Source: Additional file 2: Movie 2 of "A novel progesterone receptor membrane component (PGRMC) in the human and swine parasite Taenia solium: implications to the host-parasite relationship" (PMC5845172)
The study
The authors dissect T. solium cysticerci (the larval cyst stage) from skeletal muscle of naturally infected pigs, culture them without serum at 37 °C in 5% CO2 with or without progesterone, and inspect them daily for scolex evagination (the head turning out of the cyst) and worm length, counted as scolex, neck and strobila together. They also look for a parasite protein that could bind the hormone.

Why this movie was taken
It is a close-up of one live, evaginated cysticercus from the progesterone treatment (40 nM in the methods; 40 ng in a figure legend), with culture lasting five days. A companion movie shows a control and a treated parasite together. Single panel, filmed on an Olympus MO21 microscope; no fluorescent marker is described and the image appears to be plain transmitted light. There is no control in this view. The exact day of filming, frame interval and scale are not given.

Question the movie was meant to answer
What do the form and behaviour of a progesterone-treated cysticercus look like at close range in culture?

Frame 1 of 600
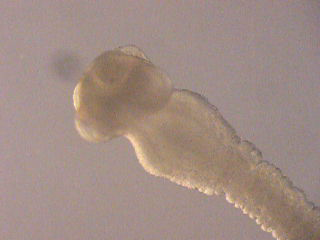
This cysticercus has completed evagination: the scolex, which lies tucked inside the fluid-filled cyst while the larva waits in pig muscle, is turned out and leads the body. Its rounded lobes are probably muscular suckers, and the curved outline within the scolex is probably a sucker rim or the edge of the rostellum; I cannot make out hooks. Contrast comes from tissue thickness and density, so the compact scolex looks darkest.

Behind a constriction, the neck is broad and nearly smooth-edged, then gives way to a body with scalloped margins. Those scallops could be tegument folded by contracted muscle or early strobilar segmentation, and one frame cannot separate them. In tapeworms generally, stem cells in the neck supply new tissue, a syncytial tegument absorbs nutrients because there is no gut, and longitudinal and circular muscles shorten and extend the body. In a human host, bile and digestive enzymes help trigger evagination and the suckers and hooks then grip the gut wall.

The study asks whether progesterone, a host steroid, pushes the larva toward evagination and growth. This movie can show this treated worm's form and movement, but without a control it cannot assign either to the hormone. The swollen neck may be a local muscle relaxation, which movement should test.

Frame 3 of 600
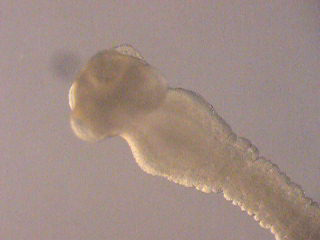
The worm's whole visible front end is swinging slightly to one side, without changing shape. Scolex, neck and scalloped body turn together by about one degree, and the body's length stays the same to within a few tenths of a percent. The scolex appears to travel along a different path from the scallops only because each part lies on a different side of the turning point. The neck is therefore not pushing the scolex forward here, and nothing shows circular muscle squeezing or longitudinal fibres relaxing.

Two causes remain. Muscle in the unseen rear body could be bending and carrying the front with it, or the dish could have been nudged and turned the worm passively. Most of the swing happens between the first two frames, which suits either. So this interval does not yet prove that the worm is active.

The scolex turns slightly less than the neck, a hint of flexing at their junction, but the difference is too small to rely on. The neck bulge persists with no travelling constriction, so whether it is a relaxed zone remains open. I see no clear sucker action.

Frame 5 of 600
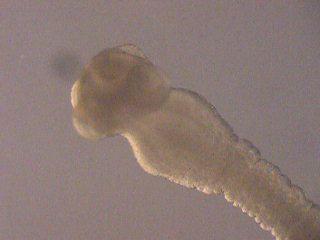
The worm holds still at first, then its front end swings back most of the way it came, by about one degree. This time the turn is graded: the scolex turns most, the neck less and the scalloped body least. A passive nudge would turn every part equally, so the gradient suggests a small active bend, probably from longitudinal muscle gaining tone on one flank. The whole change falls in the last frame step and no part shortens measurably, so I would call this a slight turn and not a retraction.

The curved outline inside the scolex frames a compact dark disc at the front of the worm, with the rounded lobes arranged around and behind it. That central, apical position suits the rostellum, perhaps with its hooks folded in, better than one of the four suckers, though a sucker cup seen face-on is still possible. The picture also dims by about an eighth here, so any change in how sharply the disc stands out need not be biological.

The neck stays broad, with no contraction wave passing through.

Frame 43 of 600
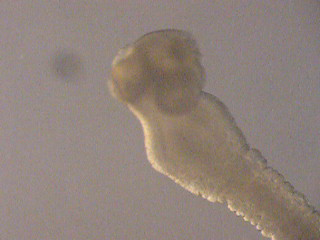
The worm is swinging its scolex toward one flank and rolling it as it turns, slowly at first and then much faster near the end of the interval. The neck margin on the outside of the bend lengthens and straightens while the opposite margin shortens slightly, and the rear scallops shift little. That pattern fits longitudinal muscle contracting on the inner flank while the outer flank relaxes and stretches; it is the first clear active bend.

The dark disc at the front travels steadily across the scolex to the leading corner on the inside of the bend, keeping its pale curved border behind it. The rounded lobes separate around it as the scolex rolls, one on the outer side and a dense one overlapping the neck, which supports reading them as members of the four-sucker set. The disc stays apical while the lobes lie behind, so it is more likely the rostellum than a sucker. Individual hooks are not yet resolved, and I see no sucker opening or closing.

The neck stays broad as it bends, and its front constriction softens on the outer side. No squeezing wave passes through it. In a host, such sweeping could help the scolex find gut wall to grip.

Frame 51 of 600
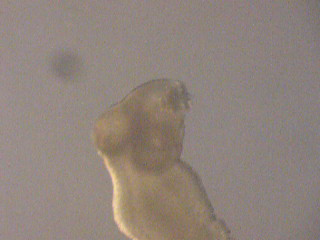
The scolex is bringing its armed apex into view. The dark disc that the roll carried to the leading corner sharpens into a jagged, spiky tuft early in the interval, and the tuft stays at that corner as the scolex draws out slightly in length. It is probably the rostellum with its hooks; *T. solium* is known to carry a double crown there, used with the suckers to grip the gut wall. The scolex may simply have rolled, or rostellar muscle may have pushed the apex outward; the slight lengthening allows the second but does not prove it. The rounded lobes sit behind the tuft, which strengthens their reading as suckers.

The whole visible worm is then carried quickly sideways by most of a neck width. Scolex, neck and scallops travel together, turning by only a few degrees and hardly changing length, while the movement speeds up and slows smoothly. A dish movement explains this best, so it is not retraction or a stroke by the worm. The neck bulge is unchanged and no squeezing wave crosses it.

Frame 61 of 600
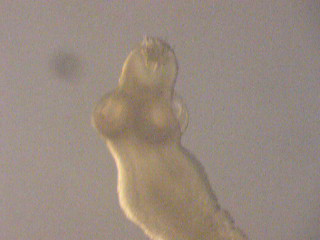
The worm is pushing its rostellum out, so the scolex changes from a slanted wedge to a domed snout with a waist separating it from the suckers. The spiky tuft swings from the corner to the tip as the apex moves away from the suckers, whose spacing barely changes. Roll alone would not readily produce this, so the new shape strengthens the muscular option left open earlier. Probably, circular and transverse muscles squeeze the apical tissue forward. At the tip, separate spikes now fan outward, supporting their identity as hooks. In taeniids generally, rostellar muscles swing hooks out to engage the gut wall.

A third, thin-rimmed lobe emerges gradually on the far flank, and pale centres show better in the other two, fitting cup-shaped suckers. Bulging, roll or focus could each contribute, so I would not claim suction.

Late in the interval the suckers and neck also advance quickly together, perhaps from lengthening farther back, though dish movement remains possible. The neck swelling persists without a squeezing wave.

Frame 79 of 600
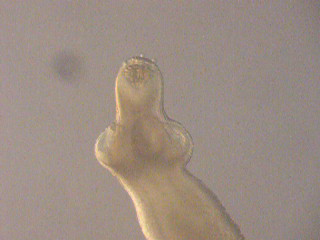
The worm is drawing its rostellum into a longer, narrower column while rolling its scolex about its long axis. The apical cone lengthens ahead of the suckers by roughly a sixth as its sides converge and become almost parallel. Narrowing leads and the length is nearly settled by three-quarters of the way through. Lengthening with thinning at roughly constant volume supports the earlier guess that circular and transverse muscles squeeze the apical tissue forward.

The hooks change from a forward-pointing fan to a compact, ordered cluster beneath a rounded tip, strengthening the crown identification. The apical pad may have bulged and swung the blades outward, but tilt could do the same.

Three suckers shift the same way around the scolex. One face-on cup turns into profile at its flank, the other moves toward the midline, and the half-hidden sucker on the far flank opens into view. With four suckers a quarter-turn apart, a roll of this kind exchanges two face-on cups for one central cup with one at each side, so no separate sucker movement is needed here. Twisting of the neck could drive it. None is seen gripping.

Scolex, neck and scallops shift forward, then back, almost as one unit, so dish movement or pulling from behind fits better than local neck contraction.

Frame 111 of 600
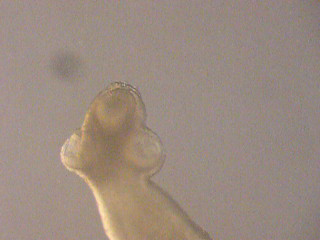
The worm is sending one sucker forward along its scolex while the rostellum begins to shorten. A rounded, denser cup facing along the viewing axis lies between the two side suckers, then slides gradually onto the base of the rostellum and bulges past one flank. The column keeps most of its length during this slide and shortens mainly near the end, when it tapers into a blunt cone. The side suckers stay much the same distance apart, so this cup probably has its own muscular control, as taeniid suckers are known to.

By the end, a rounded body fills the cone and the hook cluster is reduced to a rim at the apex. That body may be the advanced sucker covering the hooks, or the rostellar pad being drawn inward. Tipping of the apex out of plane would also shorten the cone and shift a near-side sucker forward, so it may contribute late on.

The neck keeps its width, so its squeezing is not evident. Moving one sucker at a time could let a worm regrip gut wall, though nothing is gripped here.

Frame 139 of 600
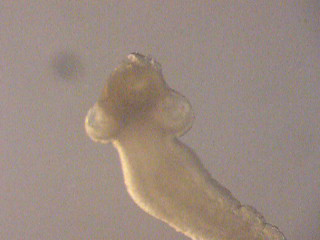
The worm is carrying its advanced sucker past the tip of its rostellum and then starting to lower it again. The outline of the rounded body, which had climbed to just behind the hooks, first domes over them and hides the crown. A pale, translucent rim then rises ahead of the dense tissue, flares slightly and sinks back. The cap follows directly from the advancing sucker and lies out of focus while one scolex flank is sharp, so it is probably the sucker's leading lip, nearer the viewer. Soft tissue extruded from the rostellar tip remains a weaker alternative. Muscles attached to the cup probably tip and lift it; reaching beyond the hooks would let it touch a surface first, though nothing is touched here.

As the rim sinks, bright, jagged points reappear around the tip, so the hooks had been covered and not lost. The column widens into a squat dome and the rounded body shows a paler centre, fitting a cup that now faces the viewer. One side sucker rounds outward from the scolex by the end, though roll could contribute.

The scolex, neck and scallops drift sideways and then move back together over several frames with little neck deformation, favouring dish movement. I still see no squeezing wave.

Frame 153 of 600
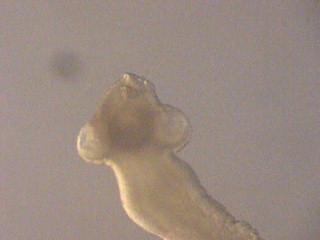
The worm is drawing its advanced sucker back down the scolex. The rounded body that had faded into the dome returns as a dense ring with a paler centre, then slides gradually rearward, closer to the side suckers and farther from the apex. The distance from apex to neck barely changes, so simple shortening or tipping of the whole rostellum explains this poorly. It strengthens the sucker reading and suggests that muscles attached to the cup pull it back toward its resting place, though roll or focus could contribute.

As the dense tissue withdraws, the front of the dome becomes paler and tapers into a cone. Jagged points remain at the tip, with others now visible just behind it, so the hook crown is still exposed. The side suckers spread only slightly.

From about midway, scolex, neck and scallops also move rearward by nearly the same amount. Local neck contraction does not explain that; shortening of the unseen rear body or dish movement could.

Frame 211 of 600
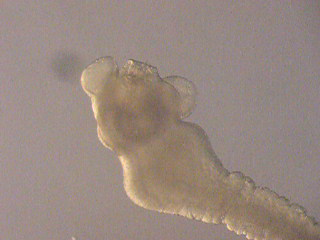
The worm is repositioning its suckers in opposite directions. One side sucker, resting by the neck at first, slides forward along its flank, slowly and then quickly around the middle of the interval. It ends as a free lobe beside the hook crown, separated from it by a cleft. Meanwhile the face-on cup keeps moving rearward, becoming a distinct ring at the scolex base, which supports the earlier sucker reading. Scolex tilt could produce opposite shifts on near and far sides, but the cleft and outward projection favour muscles moving each cup. The opposite side sucker also advances, then partly passes behind the scolex shoulder, so some roll is likely.

The rostellum becomes a short, blunt plug with jagged hooks at its rim, probably through retraction, with tilt possible.

On the flank that forms a rounded shoulder, the neck shortens by about a fifth and bulges outward. This fits longitudinal muscle contraction and is the clearest local neck action so far. The quick forward jump around the middle is different: it keeps the worm's length and direction, and a speck of debris comes into view from behind at the same time. That jump is a dish movement, so it should not be read as the rear body extending.

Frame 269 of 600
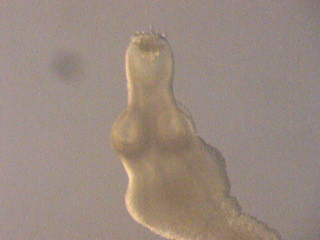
The worm is levelling its suckers and then driving the rostellum forward again. First the advanced side sucker slides back along its flank toward the neck and turns its cup into view, while the face-on cup and opposite side sucker move much less; tilt alone would not readily do that, so individual muscle control gains support. Next the scolex probably rolls, because both cups shift the same way around it as the opposite sucker slips behind.

From about midway the short plug rises through a dome into a narrow column, nearly doubling the distance from suckers to apex. Circular and transverse muscles probably squeeze it again, so this posture is repeatable. Hooks now fan around a dense apical pad, as if presented for gripping, but nothing is gripped.

The smooth neck flank inside the bend shortens further in the first half and wrinkles late. Longitudinal contraction there would buckle the tegument, so at least some scallops can be folds; this does not exclude segmentation farther back. The scolex base also shifts rearward in the second half, but the scallops shift with it while their spacing holds and debris lying on the dish slips out of view, so that part is dish movement and not retraction.

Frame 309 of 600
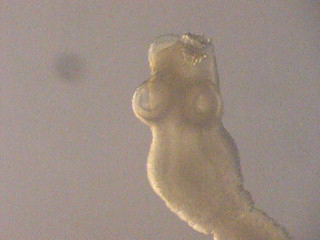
The worm is sending a far-side sucker forward to the level of its hooks while the rostellum shortens. The lobe emerges behind one face-on cup around midway, then slides quickly along the flank until its translucent rim sits beside the crown, which is pushed toward the opposite flank. The two face-on cups keep nearly the same spacing and the fourth sucker still shows as a rim behind the other shoulder, so roll explains this poorly. All four suckers are now accounted for, and individual muscle control gains further support. Nothing is gripped.

The sucker-to-apex distance falls by roughly a third, probably through rostellar retraction, with some tilt. Hook points now show at the rim and in a second arc behind it; these may be the two rows, or the blades and bases of the same hooks.

Late on, the scolex moves forward as the neck narrows slightly and its wrinkled flank smooths. This fits longitudinal muscle relaxing there, and supports those wrinkles being reversible tegument folds, not segments.

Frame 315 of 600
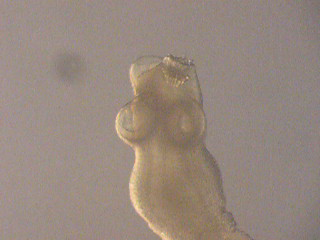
The worm is holding its posture while its whole visible front end is carried rearward and toward the flank bearing the advanced sucker. Hook crown, suckers, neck and the fold behind the neck keep almost the same spacing, so the scolex and neck muscles show no clear new action. The far-side sucker stays level with the hooks and the rostellum keeps its length, which means this arrangement outlasts the quick slide that made it, probably through sustained muscle tone.

The glide covers about a third of a neck width. It speeds up, then slows smoothly to a stop, and along the way the worm turns by less than half a degree and changes length by well under one percent. The visible rear body slants away toward the opposite flank, so simple shortening along that part should pull the scolex the other way, and bending farther back should rotate it. Dish movement therefore fits best.

The neck keeps its bulge with no squeezing wave, and its smoothed flank has not wrinkled again.

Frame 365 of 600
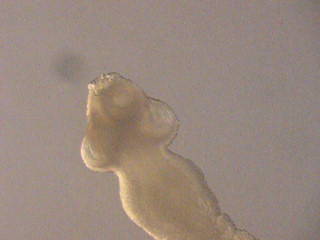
The worm is exchanging the sucker it holds forward while bending its scolex and neck to one side. The far-side sucker that sat beside the hooks slides back along its flank, then disappears behind the scolex. As it withdraws, a translucent lobe rises beside the crown on the opposite flank; that lobe recedes, and a ring with a pale centre appears just behind the hooks, probably the same cup turning toward us. Roll likely helps hide one sucker and expose another, but it cannot by itself move cups backward and forward along the scolex, so separate muscular control fits better. The newcomer could be the near-side cup or the fourth sucker; I cannot trace it securely.

The scallops at the rear end up almost where they began while the hook crown swings far sideways, so this is true bending, not dish movement. The inner neck flank shortens and the outer one lengthens, again fitting one-sided longitudinal contraction. Alternating suckers with sweeping could help a worm regrip gut wall, though nothing is gripped.

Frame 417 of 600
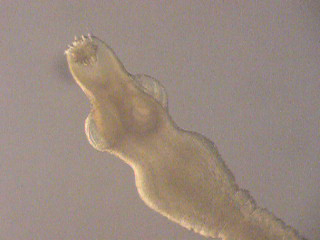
The worm is withdrawing the sucker behind its hooks and stretching the rostellum forward again. The face-on cup slides rearward first, mostly in the first half, until it settles as a pale-centred ring at the scolex base, about half as far from the neck junction as before. The hooks meanwhile unfold into a forward-pointing fan over a dense apical cluster. Late in the interval the tissue ahead of the cup narrows into a smooth column. The column therefore takes shape once the cup has cleared it, and circular and transverse muscles probably squeeze it, as in the earlier extensions.

The cup's slide identifies the newcomer as probably the near-side sucker. One side sucker slips partly behind the scolex shoulder, so roll also contributes.

The sharp notch between sucker and neck opens into a slope and the scolex lines up with the body, fitting relaxation of the one-sided longitudinal contraction. The scallops also advance gradually, perhaps by extension behind, though dish movement is possible. The neck bulge persists without a squeezing wave.

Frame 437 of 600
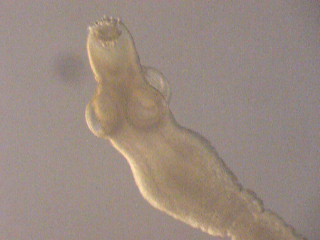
The worm is swinging its extended rostellum away from the body line, toward the flank whose sucker is half-hidden. The hook crown sweeps steadily sideways while the suckers move much less, and the sucker-to-apex distance hardly changes, so this is a bend at the rostellum's base. One-sided longitudinal contraction probably turns the column while circular and transverse muscles keep it extended.

On the opposite flank, the side sucker's translucent rim narrows as a dense lobe rounds up inboard of it, with a furrow separating it from the face-on cup. That cup barely shifts, so the side sucker may be turning itself, although slight roll or focus could contribute.

The neck lengthens modestly and its bulge flattens as both shoulders become gentler slopes, perhaps through longitudinal relaxation with some circular tone. No travelling squeeze appears.

Hook points now lie ahead of and behind a dark oval apex. The second arc noted earlier could therefore also be the other side of the circular crown, seen obliquely, and need not be a second row.

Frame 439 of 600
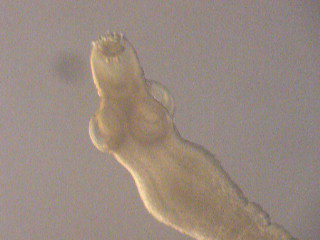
The worm is holding its posture, with the rostellum extended and bent at its base, while its whole visible front end is carried rearward. Hook crown, suckers, neck shoulders and the first deep scallop all move nearly the same distance in two similar steps. Their spacing barely changes, so I see no clear new contraction in the scolex or neck. The sucker-to-apex length and the bend both last through the displacement, probably because circular and one-sided longitudinal muscles keep their tone.

Shortening of the unseen rear body could draw the front back, but the path runs obliquely to the body line, toward the flank opposite the rostellar bend, and the worm does not noticeably rotate. Dish or stage movement therefore fits better, as in the earlier glide.

The hooks stay fanned around the dark apex and no sucker changes position. The neck bulge passes through without a squeezing wave.

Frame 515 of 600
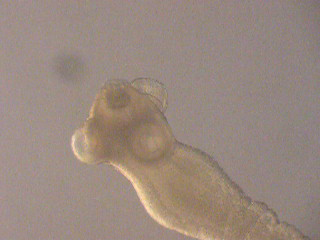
The worm is pulling its rostellum in while pushing two suckers outward. The distance from face-on sucker to apex falls by about a third, mostly in the first two-thirds of the interval, while neck and scallops barely move, so this is local shortening. Longitudinal and retractor muscles probably draw the apex back. The hook points fade into a pale dome over the dark oval, suggesting the crown is being withdrawn, though tilt or focus could also hide it.

As the column shortens, the flank sucker slides up it and juts beyond the apex. A notch in its free edge is probably the cup's mouth in profile. It then settles back beside the apex as a rounded lobe, so the cup turns or reshapes. The opposite side sucker swells from a crescent into a projecting lobe. The face-on cup hardly turns, so simple roll explains this poorly and separate sucker muscles remain likely. Such reaching could help test gut wall for grip, but nothing is gripped. No squeezing wave crosses the neck.

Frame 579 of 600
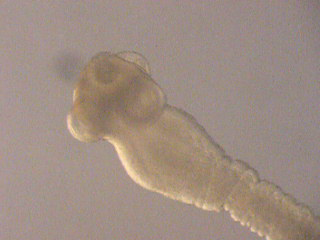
The worm is rolling its scolex about its long axis while the rostellum settles into a blunt dome. The projecting side sucker turns gradually inboard as dense tissue covers its translucent rim, the face-on cup moves toward the far margin with its pale centre blurring, and the advanced sucker slips partly behind the shoulder. All three shift the same way around the scolex, so roll explains this better than separate sucker muscles. Twisting of the neck or unequal muscle tone could drive it.

The cup-to-apex distance falls a little further and no hook points show around the dark oval, consistent with the crown staying withdrawn, though focus could also hide it.

Late on, scolex, neck and scallops jump forward together within a few frames, with little turning and no change in length, so dish movement fits best. The jump brings the boundary between neck and scalloped body fully back into view, marked by a transverse furrow with notches on both margins. Similar paired notches stood there at the start and whenever this region was visible since, through repeated bending of the neck. Such persistence suits a fixed boundary, perhaps where the strobila begins, better than a passing fold, though a standing tegument fold remains possible. The neck bulge persists without a squeezing wave.

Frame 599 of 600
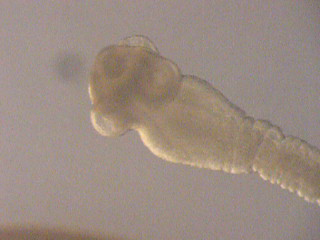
The worm is drawing its front end back while holding a resting-looking posture, with the rostellum in and the suckers projecting. In the first half scolex, neck and furrow glide rearward nearly along the body line and swing together through a small angle. This fits shortening and slight bending of the unseen rear body, although dish movement could add to it. The quick return is different: scolex and furrow first jump by almost equal amounts, and a blurred body then enters nearby, which favours dish movement.

Hook points still do not show around the dark oval, so the crown has probably stayed withdrawn. One side sucker regains its translucent rim and the face-on cup its pale centre, perhaps as the roll eases slightly or focus improves.

The transverse furrow and paired notches survive the shift, but segments and folds remain unresolved. The neck bulge ends the movie without a squeezing wave. This treated worm is actively muscular, yet without a control none of that behaviour can be assigned to progesterone.

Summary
The scolex of this evaginated cysticercus works as a muscular holdfast on a flexible neck. Circular and transverse muscles probably squeeze the rostellum forward, retractors draw it in, and longitudinal muscles bend the neck. At frame 1 the scolex is compact and the rostellum is probably the dark apical disc, with no hooks resolved. By frame 43 the worm bends and rolls; by frames 51–61 it exposes and pushes out its hook crown, then rolls and narrows the rostellum into a column by frame 79. Between frames 79 and 211 the rostellum shortens to a plug as suckers slide forward and back separately; one probably lifts its rim over the hooks before 139. The rostellum lengthens again by 269, shortens by 309, and extends once more by 417, bending at its base by 437. From 439 to 515 it retracts, and by 599 the scolex is compact again, close to its starting posture. The smooth neck stays broad, with no travelling squeeze. Several whole-front shifts (51, 211, 315, 439, 579) keep the worm's shape and are best read as dish movements; before 211 debris shifts with the worm. These are posture changes; growth was not measured.

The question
The movie answers this partly. It clearly shows one treated worm's front end: a scolex with four suckers and a hooked rostellum, a broad, nearly smooth neck, and a scalloped body (frames 61, 211, 309, 417). It also shows vigorous behaviour, with repeated rostellar extension and retraction (61–79, 269, 417, 515), sucker repositioning (211, 309) and bending (43, 365, 437). Evagination was complete before filming, and the rear body, total length and scale are missing, so neither evagination rate nor growth can be judged. True strobilar segments remain unproven. There is no control here. In the companion movie the treated worm is longer and more translucent, but the control is also evaginated and sweeps its scolex at least as widely, so sweeping alone does not mark the hormone; one pair of worms cannot settle the rest.

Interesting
First, suckers move separately, one reaching the hooks while others stay back (211, 309). This could mean local nerve control suited to stepwise regripping. I am fairly confident of the movement, less of its control, because the scolex also rolls, and at 79 and 579 roll alone explains the suckers' shifts. Tracking suckers in two views, with nerve and muscle staining, would test it.

Second, the rostellum repeatedly extends and retracts with nothing gripped (79, 211, 417, 599). It could be an internally driven probing rhythm. Repetition is clear; its cause is a guess, since handling or light might trigger it. Long recordings of treated and control worms, with and without a gut-like surface, would test this.

Third, paired margin notches mark the boundary behind the neck from frame 1 to frame 599, whenever it is in view, and a transverse furrow joins them late (579–599). They persist while neck wrinkles come and go (269, 309), so a fixed boundary is more likely than a passing contraction fold. It could be the start of the strobila; in the tapeworm Hymenolepis, wnt11a expression marks such a neck–strobila transition (PMC12900441). Relaxing the worm, then sectioning it and staining for wnt11a and dividing cells, would test this.

